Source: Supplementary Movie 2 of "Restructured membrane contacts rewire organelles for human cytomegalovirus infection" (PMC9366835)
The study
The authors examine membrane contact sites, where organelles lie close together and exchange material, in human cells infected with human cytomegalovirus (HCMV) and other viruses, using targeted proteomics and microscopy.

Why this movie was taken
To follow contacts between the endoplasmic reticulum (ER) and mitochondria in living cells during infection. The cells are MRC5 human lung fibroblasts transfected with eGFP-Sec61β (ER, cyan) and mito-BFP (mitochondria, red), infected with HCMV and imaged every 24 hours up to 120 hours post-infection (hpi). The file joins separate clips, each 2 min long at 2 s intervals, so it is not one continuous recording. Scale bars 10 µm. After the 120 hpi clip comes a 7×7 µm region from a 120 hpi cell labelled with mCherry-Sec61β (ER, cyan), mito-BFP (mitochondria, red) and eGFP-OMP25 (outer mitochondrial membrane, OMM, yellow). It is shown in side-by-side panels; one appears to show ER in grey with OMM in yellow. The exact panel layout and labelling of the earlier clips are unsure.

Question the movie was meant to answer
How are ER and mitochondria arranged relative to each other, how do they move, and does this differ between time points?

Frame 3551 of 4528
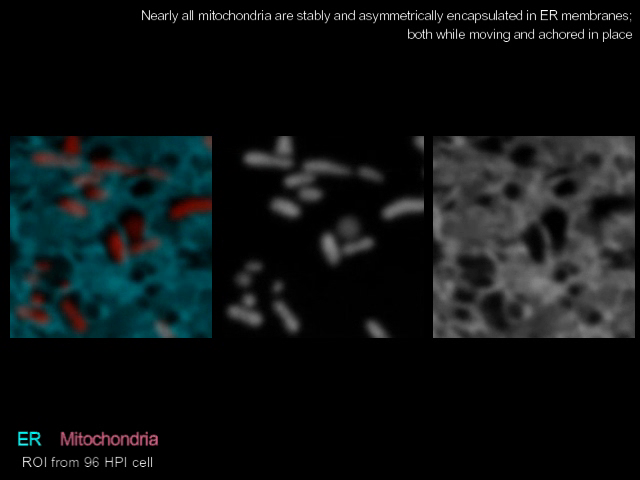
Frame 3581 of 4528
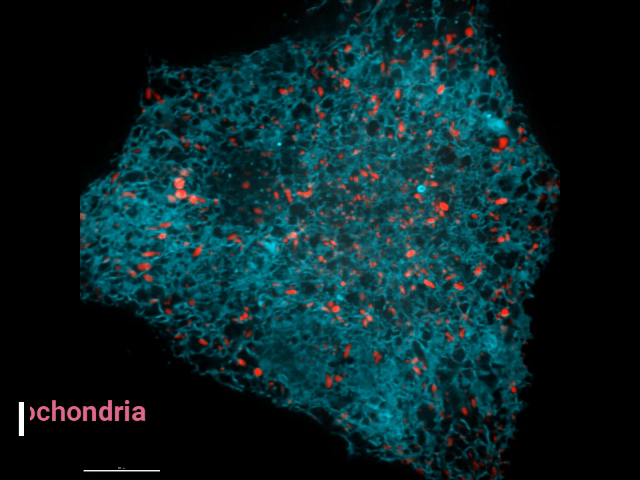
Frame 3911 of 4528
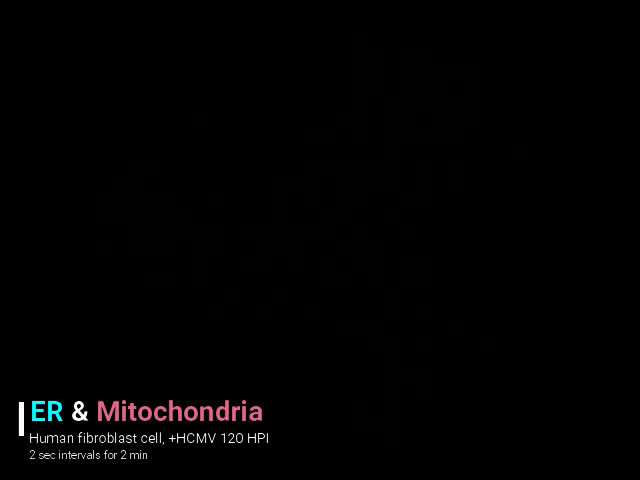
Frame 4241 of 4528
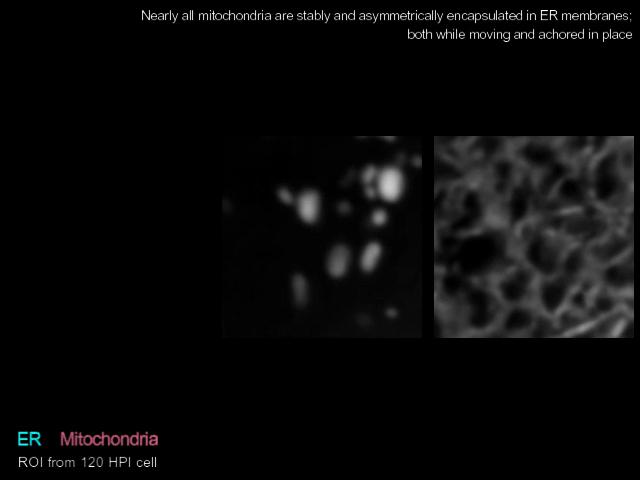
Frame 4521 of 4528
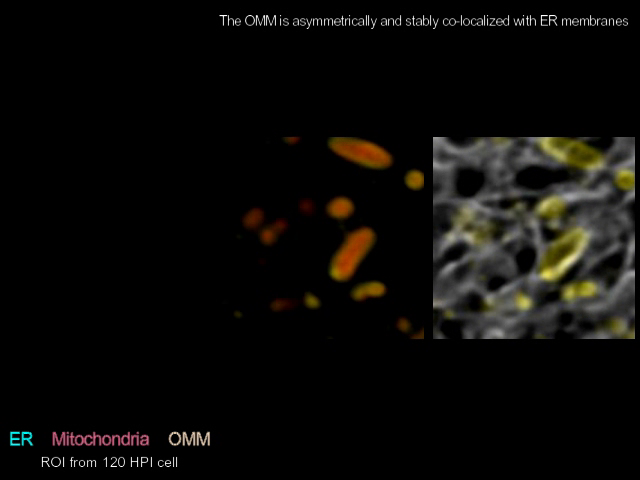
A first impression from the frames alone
Neighbouring mitochondria carry different outer-membrane to matrix proportions. Seen: the companion and several small bodies are rich in OMP25 and poor in mito-BFP, while the central mitochondrion is matrix-rich; the two still differ after they part. Small bodies naturally have more surface per volume, but the companion is not tiny. Inference: low fusion may let contents diverge, or some bodies may be outer-membrane-derived compartments, mitochondria with reduced matrix import, or OMP25 on another organelle such as peroxisomes.

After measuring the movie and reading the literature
Neighbouring mitochondria differ in colour; cause unsettled
In one late-infected cell, a slim mitochondrion shows much less interior label for its outer-membrane label than its larger neighbour; its thinness accounts for most of that, but bodies of equal size also differ, and focus or a real difference in contents cannot be told apart.

No test here can settle the cause: there is one cell, one plane, and no depth, raw channels, measured mock control or further marker. What follows is a confirmed difference with an inferred explanation.

In the last clip a large mitochondrion with a red interior lies beside a slimmer yellow one, which departs. The difference is in the pixels: two panels give the same outer-membrane signal (r = 0.96). The companion's log2 outer-membrane/matrix ratio is about 2.1, against about 0.2 for the large body, in display units. Outer-membrane brightness is equal (98 v 101) and matrix brightness about a third (32 v 101).

A thinner mitochondrion of identical composition should look like this. The companion is not short, but it is narrow, about 0.6 against 1.0 µm after blur. A simple shell-and-core model predicts a difference of about 1.0-1.8 log2 units without a forward focal shift; 1.6-1.7 is seen at frames 4353-4369. So thinness explains much of it. But most settings undershoot: only 4 of 28 reach 1.58, and all 28 predict a brighter companion matrix than observed. Later frames show larger differences, up to 2.5.

Size alone fails. Two of two size-matched pairs also differ. A red elongated body and the companion read 0.17 and 1.95 at frame 4361, and differ by 2.0 and 2.8 at 4377 and 4385. Two round bodies of like width read 1.12 and 1.99 at 4353, although the redder one touches neighbours.

Focus is the natural second factor. In 8 of 15 tracks the ratio rises strongly with brightness (r = 0.79-0.96), including the red body of the first pair, and one track swings by 4 log2 units, perhaps with passing bodies mixed in. Composition cannot plausibly swing like that in seconds. Yet 7 of 15 tracks, the companion among them, do not follow brightness, and my model did not reproduce dim bodies turning red at matched focus. Unequal optics, background cut or deconvolution remain guesses.

No replicate exists: 0 of 2 other movies opened carry an outer-membrane label. Mock stills in Fig. 2G also vary from yellow to orange along one tubule, by eye, so an infection effect is unsupported.

The paper uses this region for asymmetric ER contact; I found no ratio in the text, Figs 2-3 or searched supplements, but did not view supplementary figure pages. The nearest known result is Tom20 differing among separated mitochondria in uninfected cells (PMC8301041).

Conclusion: observation confirmed. Size plus focus or channel display suffices at about 55%; a real difference in this cell is about 38%; low fusion, import failure and other organelles are untested.

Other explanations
1. Real difference in matrix label or OMP25 load between separated mitochondria in this cell (about 38%). For: 2 of 2 size-matched pairs; companion's persistent offset; peak brightness close in pair (a) at 4361. Against: one cell, one plane, unknown display cut-offs and depth; pair (a)'s red body follows brightness (r = 0.89); pair (b) lies in a touching trio; mock stills also show yellow and orange stretches on one tubule (by eye). That low fusion or infection causes it is untested.
2. OMM-derived, matrix-excluded bodies (about 4%, tiniest bodies only). For: track 19 at 3.3; yellow tails. Against: shells of 0.10-0.15 µm radius give about 2.5-3.5 with no matrix loss, more with background cut. The companion keeps a faint matrix signal, but a lower k would reduce it.
3. OMP25 on peroxisomes (about 2%). Against: elongated companion with faint matrix signal; peroxisomes in Movie 3 are puncta or clusters. No co-label; untested.
4. Sequential channel capture or motion (about 1%). Against: offset persists over the clip. Channel centroids differ by 2-3 px in the central body, which may be asymmetric focus or labelling.
5. Repeated or spliced frames: no evidence after the held opening images.

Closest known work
Nearest: PMC8301041 (opened by passages): individual mitochondria in one cell differ in protein content (Tom20), with gradients that need separated mitochondria; hyperfusion largely abolishes them. Same: OMM protein differs among separated mitochondria. Differs: uninfected Vero cells, perinuclear-to-peripheral scale, endogenous Tom20. Left as new, if real: an OMM-to-matrix label difference between same-size neighbours in one HCMV-infected fibroblast.
PMC10998583 (opened by passages): tail-autotomy makes OMM-only vesicles in COS-7 cells using Omp25. Same: OMM-positive, matrix-poor bodies and tails. Differs: no virus, full matrix exclusion; no birth event is shown here.
PMC4014713 (opened by passages): vMIA-EGFP rim around mito-BFP matrix in fibroblasts. Same: rim v matrix imaging. Differs: no ratio between mitochondria found in the passages read.
PMC4713473 (abstract only): matrix-free OMM vesicles in Arabidopsis.
PMC9366835 (source): same movie; ratio not reported.

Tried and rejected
Size as the whole explanation: rejected (size-matched pairs; regression R2 0.15). Brightness as a universal explanation: rejected (7 of 15 tracks do not follow it); across all object-frames the correlation with brightness is -0.05. Model fit: assumptions were varied, not fitted to a measured PSF, and most settings undershoot. Automatic tracks split the central body and companion (4/39, 26/37) and merged clustered spheres; a finer segmentation followed, whose companion values at 4345 (4.1, 6.7) were set aside because near-zero matrix makes the logarithm explode, although they point towards a larger difference. Mock stills could not be measured as pixels by script. Literature searches gave no direct report.

